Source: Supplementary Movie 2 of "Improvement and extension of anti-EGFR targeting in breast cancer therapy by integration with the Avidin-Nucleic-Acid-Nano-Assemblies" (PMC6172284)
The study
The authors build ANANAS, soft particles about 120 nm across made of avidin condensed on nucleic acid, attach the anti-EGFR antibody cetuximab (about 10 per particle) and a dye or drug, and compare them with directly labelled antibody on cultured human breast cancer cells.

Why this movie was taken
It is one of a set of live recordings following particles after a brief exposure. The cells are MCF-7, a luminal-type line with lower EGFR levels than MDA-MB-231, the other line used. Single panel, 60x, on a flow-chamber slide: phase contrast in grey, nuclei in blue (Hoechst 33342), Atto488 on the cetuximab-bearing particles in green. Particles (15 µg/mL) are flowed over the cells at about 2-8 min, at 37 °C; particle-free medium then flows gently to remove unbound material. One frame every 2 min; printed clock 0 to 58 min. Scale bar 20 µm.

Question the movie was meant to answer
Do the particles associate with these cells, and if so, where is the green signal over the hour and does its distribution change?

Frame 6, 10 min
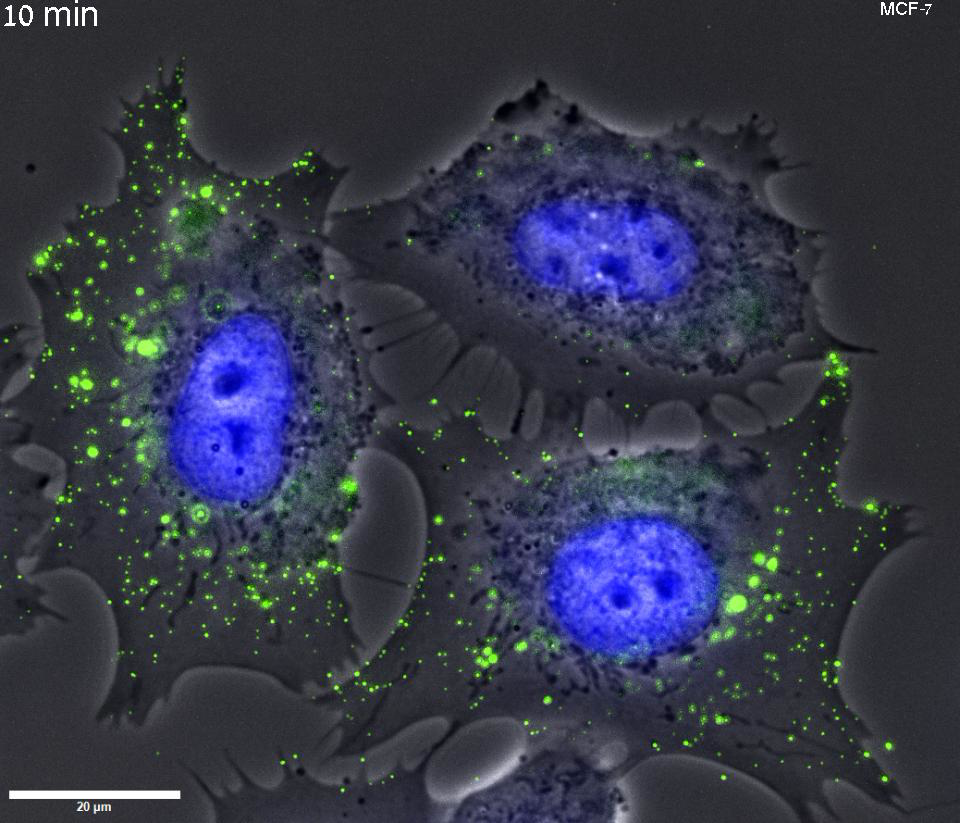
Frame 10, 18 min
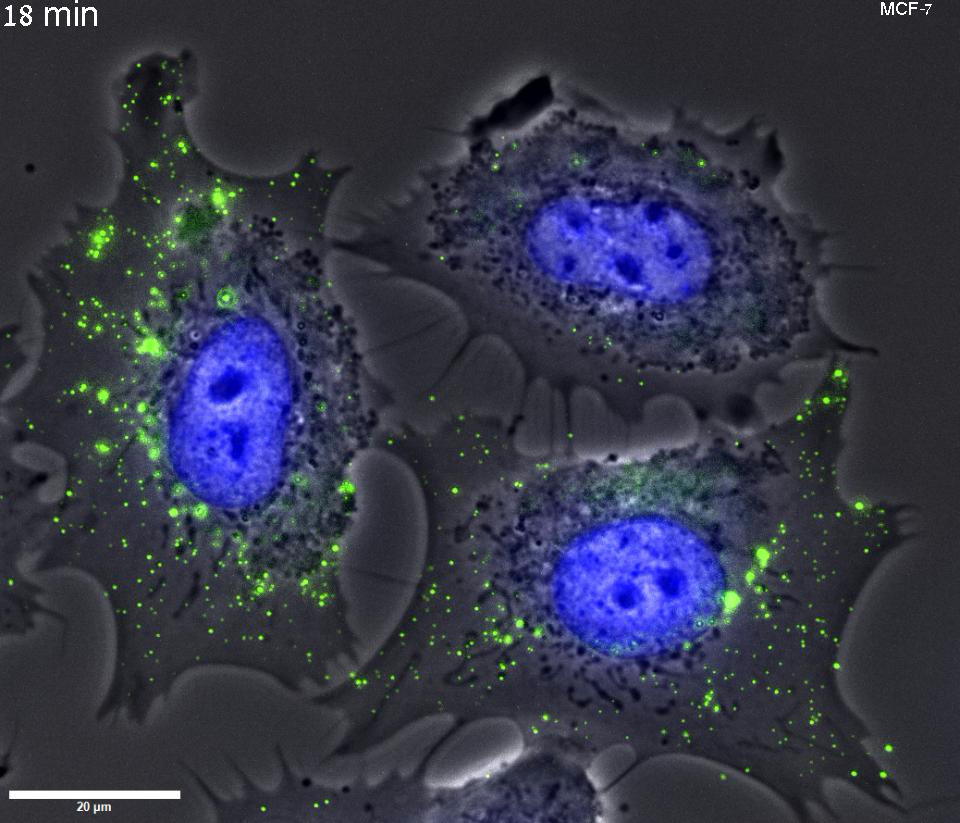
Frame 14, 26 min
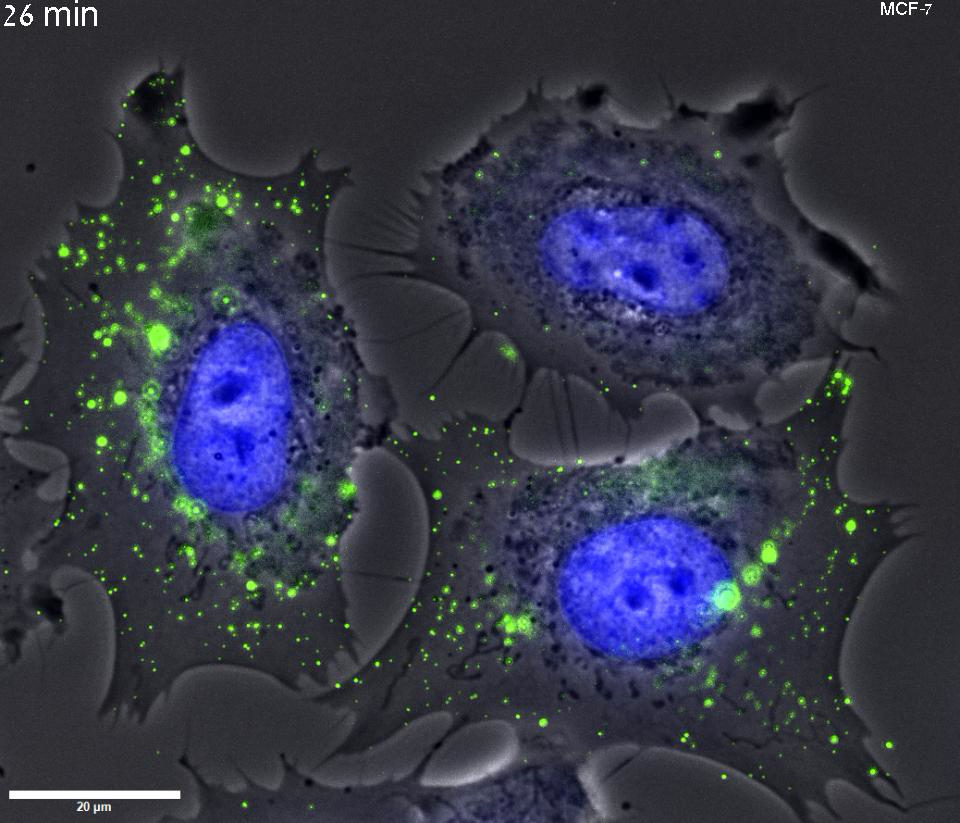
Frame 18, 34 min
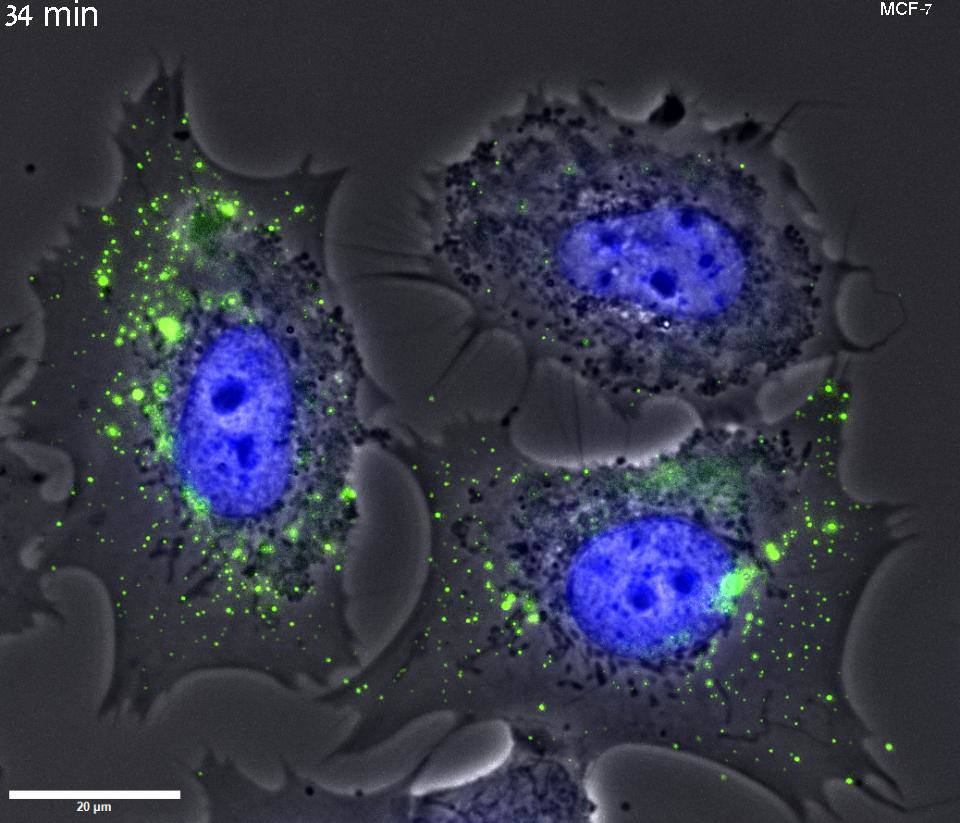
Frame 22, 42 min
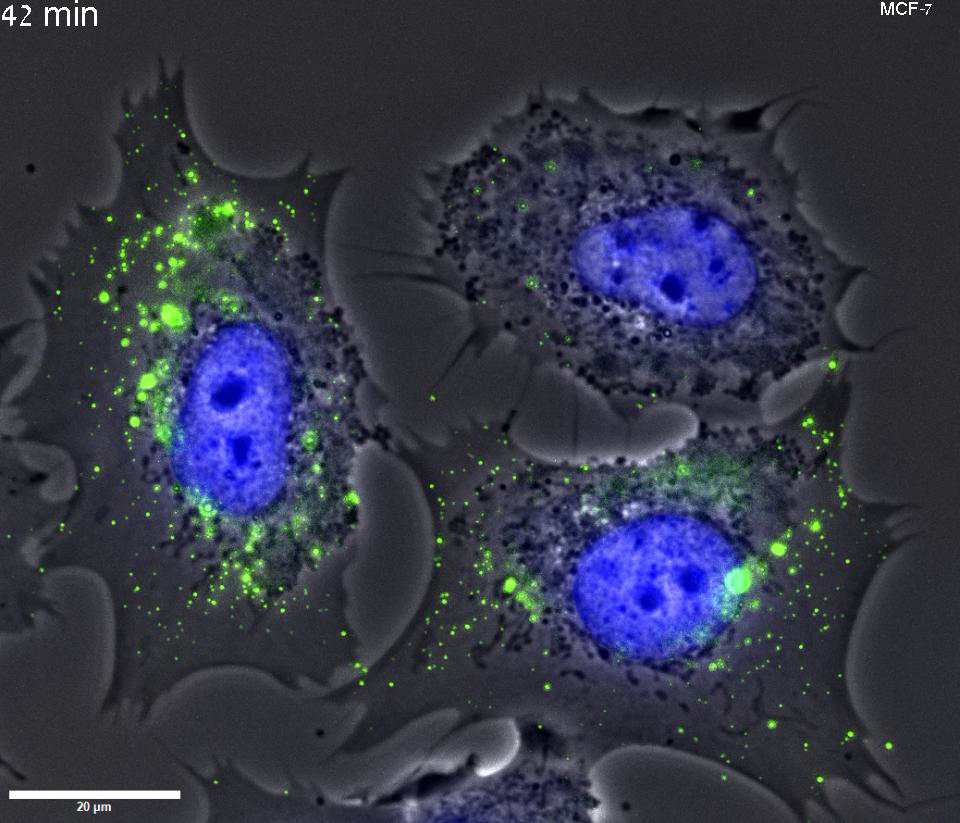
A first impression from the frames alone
The lower cell's nucleus moves onto the particle mass more than the mass moves inward. Seen: judged against the scale bar on the contact sheets, the lower nucleus shifts roughly 3 µm toward the mass between 10 and 58 min. The mass itself changes position by only about 1 µm, and the left cell's nucleus stays almost still, so stage drift does not explain this. Inference: much of the growing overlap, and part of this cell's fall in particle-to-nucleus distance, comes from the nucleus moving and not from cargo transport. This qualifies the summary's 'inward shift' for the lower cell. It also raises the possibility that the mass is anchored, for example on a stable cytoskeletal site or the upper membrane.

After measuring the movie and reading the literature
Nucleus and particle clump approach each other
In one breast cancer cell, the nucleus and a clump of swallowed nanoparticles first close in on each other and then stay about the same distance apart while both move, so the clump is not standing still as the nucleus slides onto it.

What cannot be settled comes first. This is one mass in one cell, no other cell measured repeats the nucleus moving onto a mass (0 of 1), and what joins mass to nucleus, if anything, was not tested.

The first reader saw the lower MCF-7 nucleus shift about 3 µm toward a particle mass that moved only about 1 µm, and suggested an anchored mass. The nuclear shift is real: 3.8 µm from 10 to 58 min against fixed marks, with an 18.5° turn not noted before. The near-stillness is not: the mass moves 4.1 µm net, mostly along the nuclear rim, and only its horizontal change is about 1 µm.

Until about 24 min the two approach each other by 2.6 µm, the mass supplying 1.5 and the nucleus 1.05. Afterwards their separation changes by only 0.34 µm while the mass goes outward and upward. That contradicts an anchor in the slide frame, and means cargo movement was the larger share of the real approach.

Does the mass ride on the nucleus? Its scatter drops from 1.11 µm in the slide frame to 0.44 in the turning nuclear frame, whereas three other clusters in the cell scatter more there. But step correlations are weak (0.10, 0.42), 1.2 µm of slip remains, and 9.7% of arbitrary directions fit as well. Movie 1 looked like a repeat, but three other clusters in that cell move the same way as mass and nucleus, so the cell as a whole is shifting. Coupling is therefore possible, not shown.

The caution about the paper's 'inward shift' is partly right. Nuclear motion goes with 38% of this cell's fall in green-weighted distance, but without the mass the contribution is nil (15.48 against 15.43 µm). The paper's general statement is not overturned.

Cause of the nuclear motion is unknown. The upper nucleus, without a large mass, moves about 8 µm, so a mass is not required. Saturated frames 3-5 hide when the mass formed.

The paper describes perinuclear gathering and shows this field in Fig. 4c without mentioning nuclear movement in the passages read; Fig. 3 shows fixed cells with Lysotracker. A relatively immobile perinuclear vesicle cloud is known (PMC4930482), and a vimentin anchor is proposed (PMC10505911). What remains is a modest measurement caution: separate nuclear from cargo movement before reading overlap as transport.

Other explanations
1. Mass anchored in the slide frame or upper membrane while the nucleus slides onto it (first reader). For: under 1 µm net x motion, growing overlap. Against: 4.1 µm net motion; 2.4 µm outward along the nucleus-mass axis after frame 13. About 5%.
2. Stationary nucleus, all cargo transport (stated refuter). Against: nucleus moves 3.8 µm without drift. About 1%.
3. Mass moves along its own cytoskeletal track and matches nuclear motion by chance. For: weak step correlation, 9.7% direction null, residual slip, chain of clusters in a line with the outer one near-stationary (scatter 0.49 µm in the slide frame). Against: scatter 0.44 against 1.11 µm. About 25%.
4. Specific mechanical coupling of the mass to the nucleus. For: the 0.44 µm scatter and the contrast with three other clusters. Against: all items under 3; no second case. About 10%.
5. Centroid error from merging, display clipping or focus. For: area grows from 382 to 1,300-1,800 px and ring patterns change. Against: the brightest-core track gives the same order (1.31, 1.07, 0.50 µm). Affects size, not sign.
6. Mass pulls the nucleus. Not excluded by timing: the nucleus shifts about 2.7 µm between frames 1 and 6, but frames 3-5 are saturated with green (over 98% of pixels), so when the mass formed is hidden. The upper nucleus, without a large mass, moves most, so a mass is not required.

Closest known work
Nearest opened: PMC4930482 (opened, passages). Same: a relatively immobile perinuclear vesicle cloud with a mobile periphery. Differs: displacement over about 5 min; nothing on a moving or turning nucleus in the passages read. Left as new: only the split of nuclear and cargo motion for one mass in one cell.
PMC10505911 (opened, passages): vimentin and RNF26 anchor perinuclear ER and endolysosomes; a candidate tether, not tested here.
PMC6172284 (source, opened): same particles, perinuclear gathering, no separation of nuclear motion in the passages read.
PMC8316374 and PMC2850381 (search openings only): ER tethering of endolysosomes by SNX19; centrosome tethering to nuclei in G2.
Interphase nuclear rotation is general knowledge; three searches returned no dedicated paper.

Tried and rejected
Stage drift: rejected. A patch-correlation drift check failed on a software argument and was replaced by the two fixed marks. Tight frame-by-frame locking: not supported. Direction null: 9.7%, not decisive. Movie 1 as a repeat of coupling: withdrawn, because from frame 10 to 30 the mass moved (-4.8, -4.1) µm, the right cluster (-5.7, -5.4), the tail cluster (-2.9, -2.8) and the left lower cluster (-3.5, -1.7), with the slide spot still (-0.2, 0.0). My earlier argument that the nucleus moved before the mass existed: withdrawn, because saturated frames hide its formation. Left-nucleus turn of about 8°: not used, correlation falls to about 0.75. Phase texture outside the nucleus: many weak matches; at 1.3 µm out it follows partly at the mass's angle (error 1.1 µm), so local cytoplasm may be carried too.

